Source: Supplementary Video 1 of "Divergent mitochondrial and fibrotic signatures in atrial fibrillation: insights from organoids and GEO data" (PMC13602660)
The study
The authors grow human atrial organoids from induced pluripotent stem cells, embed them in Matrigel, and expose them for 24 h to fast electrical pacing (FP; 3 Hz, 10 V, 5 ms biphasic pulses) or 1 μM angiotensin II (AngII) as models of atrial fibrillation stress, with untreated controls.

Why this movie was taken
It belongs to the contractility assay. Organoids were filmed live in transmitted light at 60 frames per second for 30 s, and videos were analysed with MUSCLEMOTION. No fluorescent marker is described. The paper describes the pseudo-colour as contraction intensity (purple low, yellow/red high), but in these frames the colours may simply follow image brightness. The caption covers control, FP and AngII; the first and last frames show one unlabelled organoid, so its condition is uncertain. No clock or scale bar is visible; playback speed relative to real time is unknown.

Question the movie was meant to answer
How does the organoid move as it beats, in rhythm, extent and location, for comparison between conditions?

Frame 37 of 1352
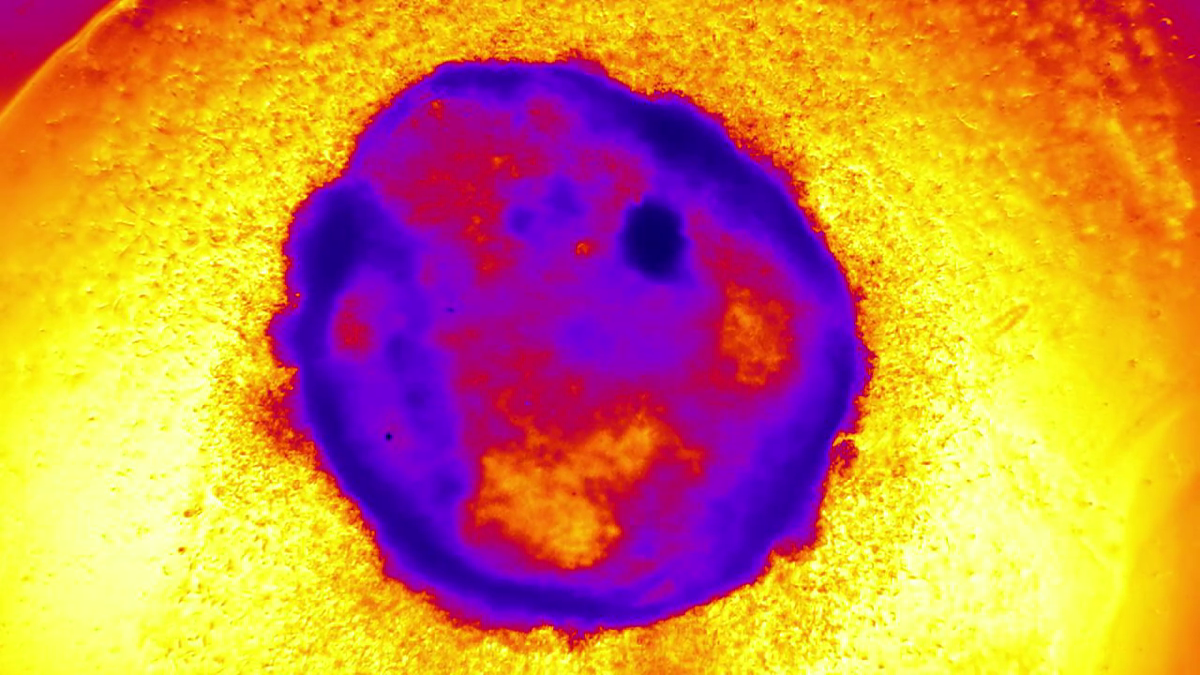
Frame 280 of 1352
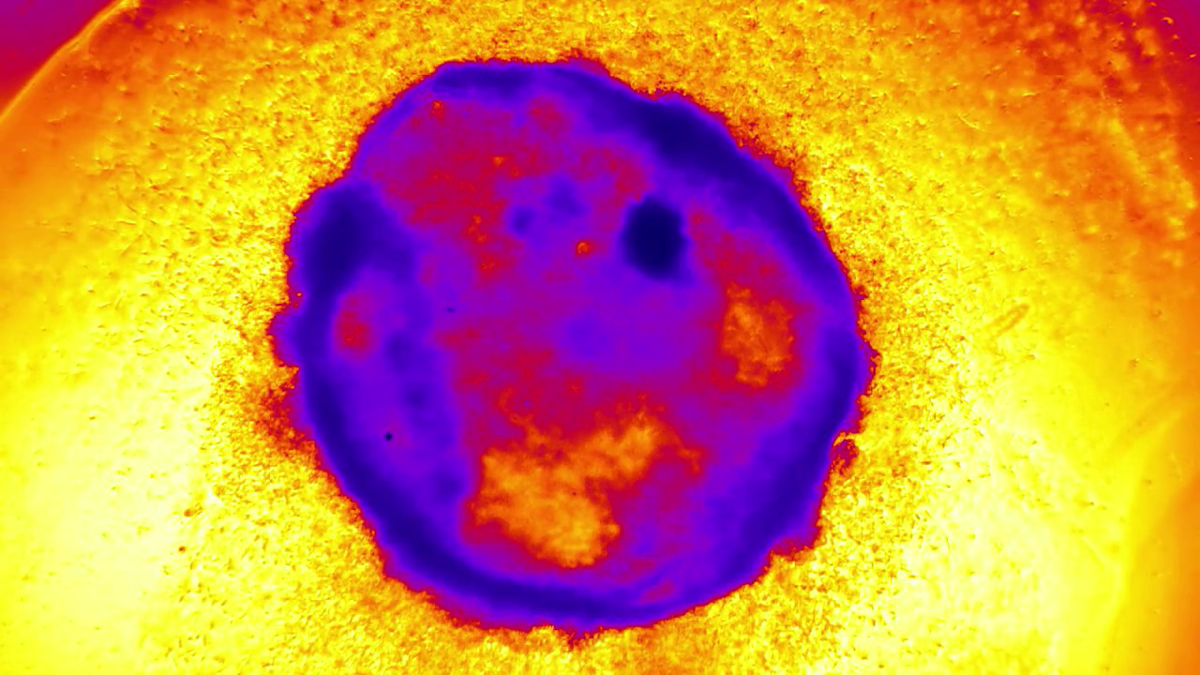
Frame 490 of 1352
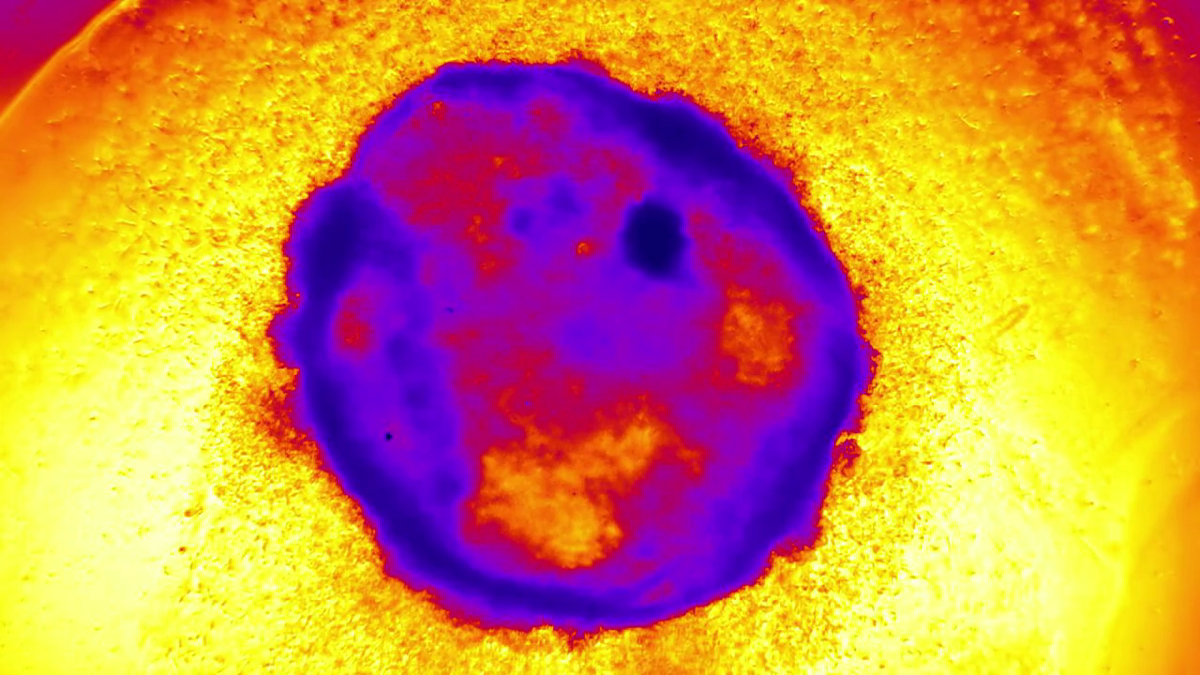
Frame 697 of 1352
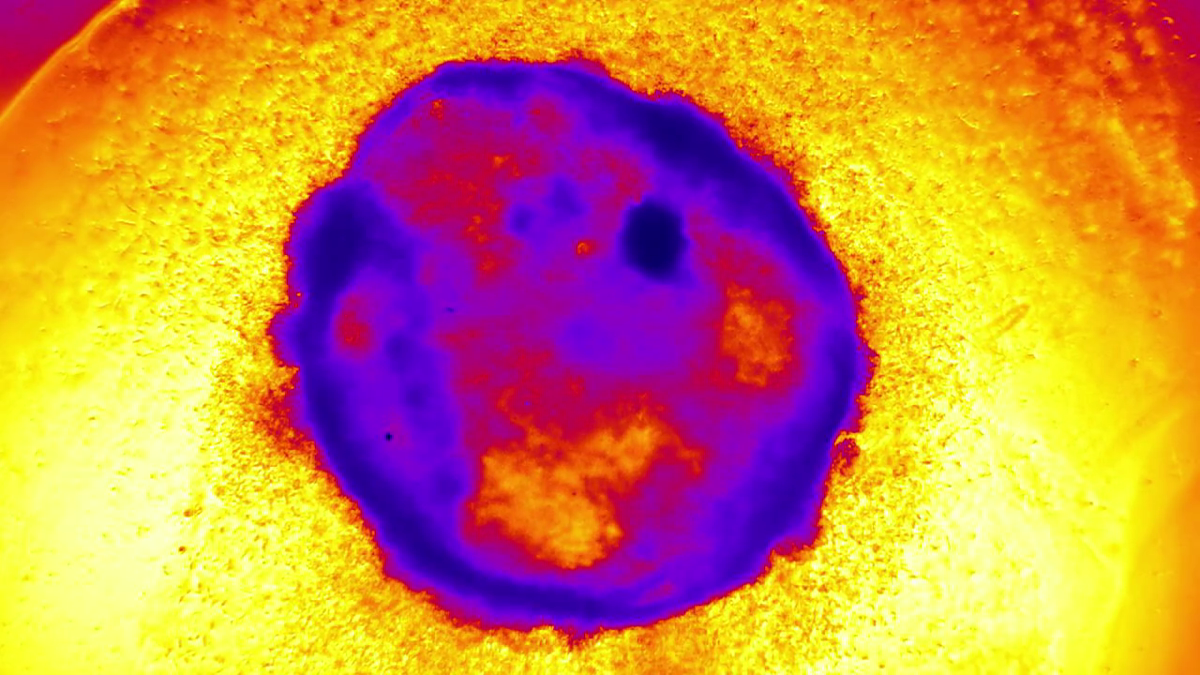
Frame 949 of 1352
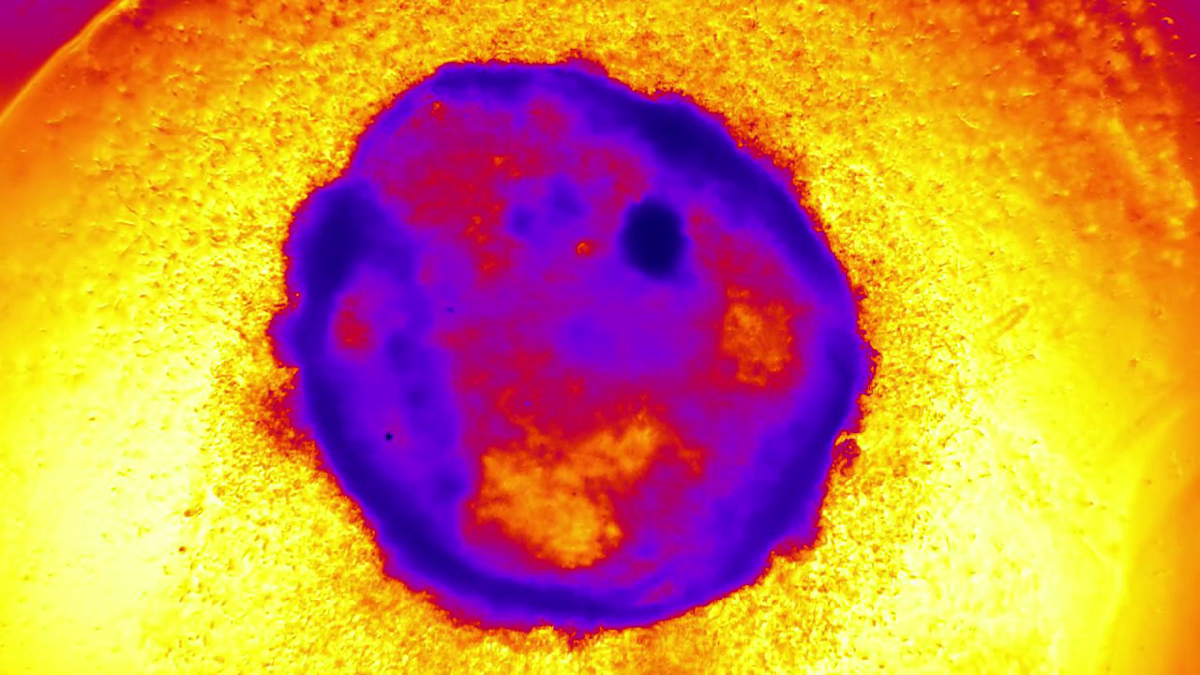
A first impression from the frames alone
Two groups with nearly equal rates seem to linger near alternation, then slip. Seen, with timing good only to about 3 frames: the opposite wall peaks about 9 frames after the upper-left wall near frame 244, then 16, 21 and 18 frames after it near 456, 661 and 913, then 30 frames after it near 1117, and together with it near 1327. If I count the cycles correctly, the lag barely changes from about frame 456 to 913, when the walls roughly alternate, and changes faster before and after. Known: weakly coupled oscillators can dwell near a preferred phase and then slip. Inference: these groups may not be fully isolated. A residual electrical link, or stretch sensed by the cells, could adjust their timing without locking them.

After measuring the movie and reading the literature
Two beating patches drift, stall, then drift again
In one lab-grown heart organoid, two patches of muscle with nearly equal beat rates drift through one cycle of relative timing and stall once, for about 11 beats near alternation, but a single stall cannot show that the patches influence each other.

What cannot be tested comes first. The claim that the two walls influence each other needs several slips past the same phase, or a blocker; the movie has one slip and neither is available. The source figure for this experiment could not be opened.

This organoid does not beat as one. A block-wise spectral map shows patches with different sharp rates: about 35.1 frames (upper-left wall), 35.6 (right wall), 42.2 (top), 26.5 (upper right), 24.1 (bottom) and 29.9 (lower centre). The finding concerns the two closest in rate, the upper-left and right walls.

The first reader's measurements hold: 6 of 6 lags agree within 3 frames, with split-half timing error of 0.1 and 0.4 frame. The phase difference advances about one cycle, forward until about frame 614, flat to slightly backward until about 965, then forward again. Both separate halves of the right wall show it; its outer-rim crop, which mixes rhythms, gave no usable beat series. A slip at constant speed within timing error is excluded.

Does the stall exceed independent jitter? Barely. Surrogates with shuffled intervals give p from 0.007 to 0.10, 0.02 after correction; surrogates keeping each wall's own drift give 0.02 to 0.28. Of 10 different-rate pairs in the movie only this one has any shuffled-interval p below 0.05; it is also the only near-equal pair. In a window chosen afterwards the two rates converge and then revert. Those results favour coupling.

Direct tests do not. Upper-left intervals ignore right-wall phase (p=0.99), right-wall intervals depend on upper-left phase only at p=0.10, and intervals do not covary (r=0.03). At matching right-wall phase the upper-left wall beat fast on two beats and slower on later ones. Simulated coupling of 0.04 cycle per beat would probably have shown; 0.02, the fitted value, would be detected a quarter of the time. One locked pair of sites is clearly recognised here, though it may be one patch.

Repeats: 0 of 1 testable movie. A near-equal pair in MOESM1 slips twice without excess stall; MOESM3's four patches are too sparse and irregular.

The paper text I read describes fragmented or irregular motion and reports amplitude and speed, without regional phase. Independent spheroids overtaking each other and synchronising mechanically are in print, as is intermittent synchrony through fibroblasts.

Conclusion: stall seen once, in one pair of one organoid; independent drifting clocks fit best (0.7); weak coupling open (0.2). All timing is in file frames; real speed is unknown.

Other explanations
1. Weak residual coupling, electrical or by stretch, with dwell and slip: about 0.2. FOR: the marginal statistics and convergence above; fitted slowest phase 0.64, coupling K=0.020 cycle/beat below detuning 0.036. AGAINST: no significant phase dependence, no repeat in MOESM1. Tests it needs and lacks: several slips past the same phase, and a gap-junction or stretch-channel block; neither can be run here. Power: K of 0.04 or more is disfavoured (2% chance of so small a fit, if the fitted phase is right), but K of 0.02 is detected only 23% of the time. 
2. Shared slow drift (temperature, medium): about 0.03. UL slows while R speeds up in the stall. 
3. Measurement crosstalk between regions: about 0.03. Two separate halves of R agree to 0.41 frame and both show the stall; the rim crop failed. 
4. Frozen frames: no sampled pair among those kept is identical; top and bottom patches keep their rates across the stall.

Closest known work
Nearest: PMC8313529 (opened, passages): pairs of hiPSC cardiac spheroids beat independently (0.86 and 1.54 Hz, phases overtaking) until a shared compressing surface synchronises them, probably by mechanics alone. Same: separate beating muscle masses overtaking in phase, with mechanical coupling as candidate. Differs: two spheroids, imposed compression, full synchrony. Left as new: only that two patches inside a single organoid drift past each other with one stall; any coupling is unproven. 
PMC3123623 (opened, passages): cardiomyocytes linked through fibroblasts lose synchrony for under 30 beats and regain it. Same: weakly linked heart cells. Differs: on-chip cells, real locking. 
PMC3973360 (opened, passages): noisy phase slips of Chlamydomonas flagella. Same: model. Differs: organism, mostly locked. 
Not opened, search listing only: PMC9541716 (stretch-channel blocker and beat variability), PMC8178324 (synchronised cluster intervals). 
Six title-and-abstract searches found no report of phase dwell between foci in one organoid; that is weak evidence of absence.

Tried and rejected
- Phase-dependence of intervals, 20 ordered pairs of five foci: 1 of 20 at p<0.05 (R on upper-right phase, p=0.02), as expected by chance. 
- Common drift: rejected, UL and R move oppositely. 
- R outer-rim crop: mixed rhythms, apparent spurious beat, not used. 
- Fits for the adjacent 38.9-frame focus and second 42-frame spot were unreliable (interval SD 6.3 and 4.2), so nearest-neighbour coupling is untested. 
- Positive control for locking: B-BR, slip -0.05 cycle over 56 beats, 0 of 1,000 surrogates as tight; these may be two views of one patch. Second candidate, MOESM1 R-C: constant lag of about 0.2 cycle apart from a disturbance near frame 400, where C seems to miss a beat and a false low peak was scored; its formal tightness test is not significant (p=0.09). 
- Earlier statement that UL beat fast then slowly at phase 0.50-0.67 was too broad: one of the three fast intervals (32.2) began at R phase 0.56, outside the slow beats' range; narrowed.

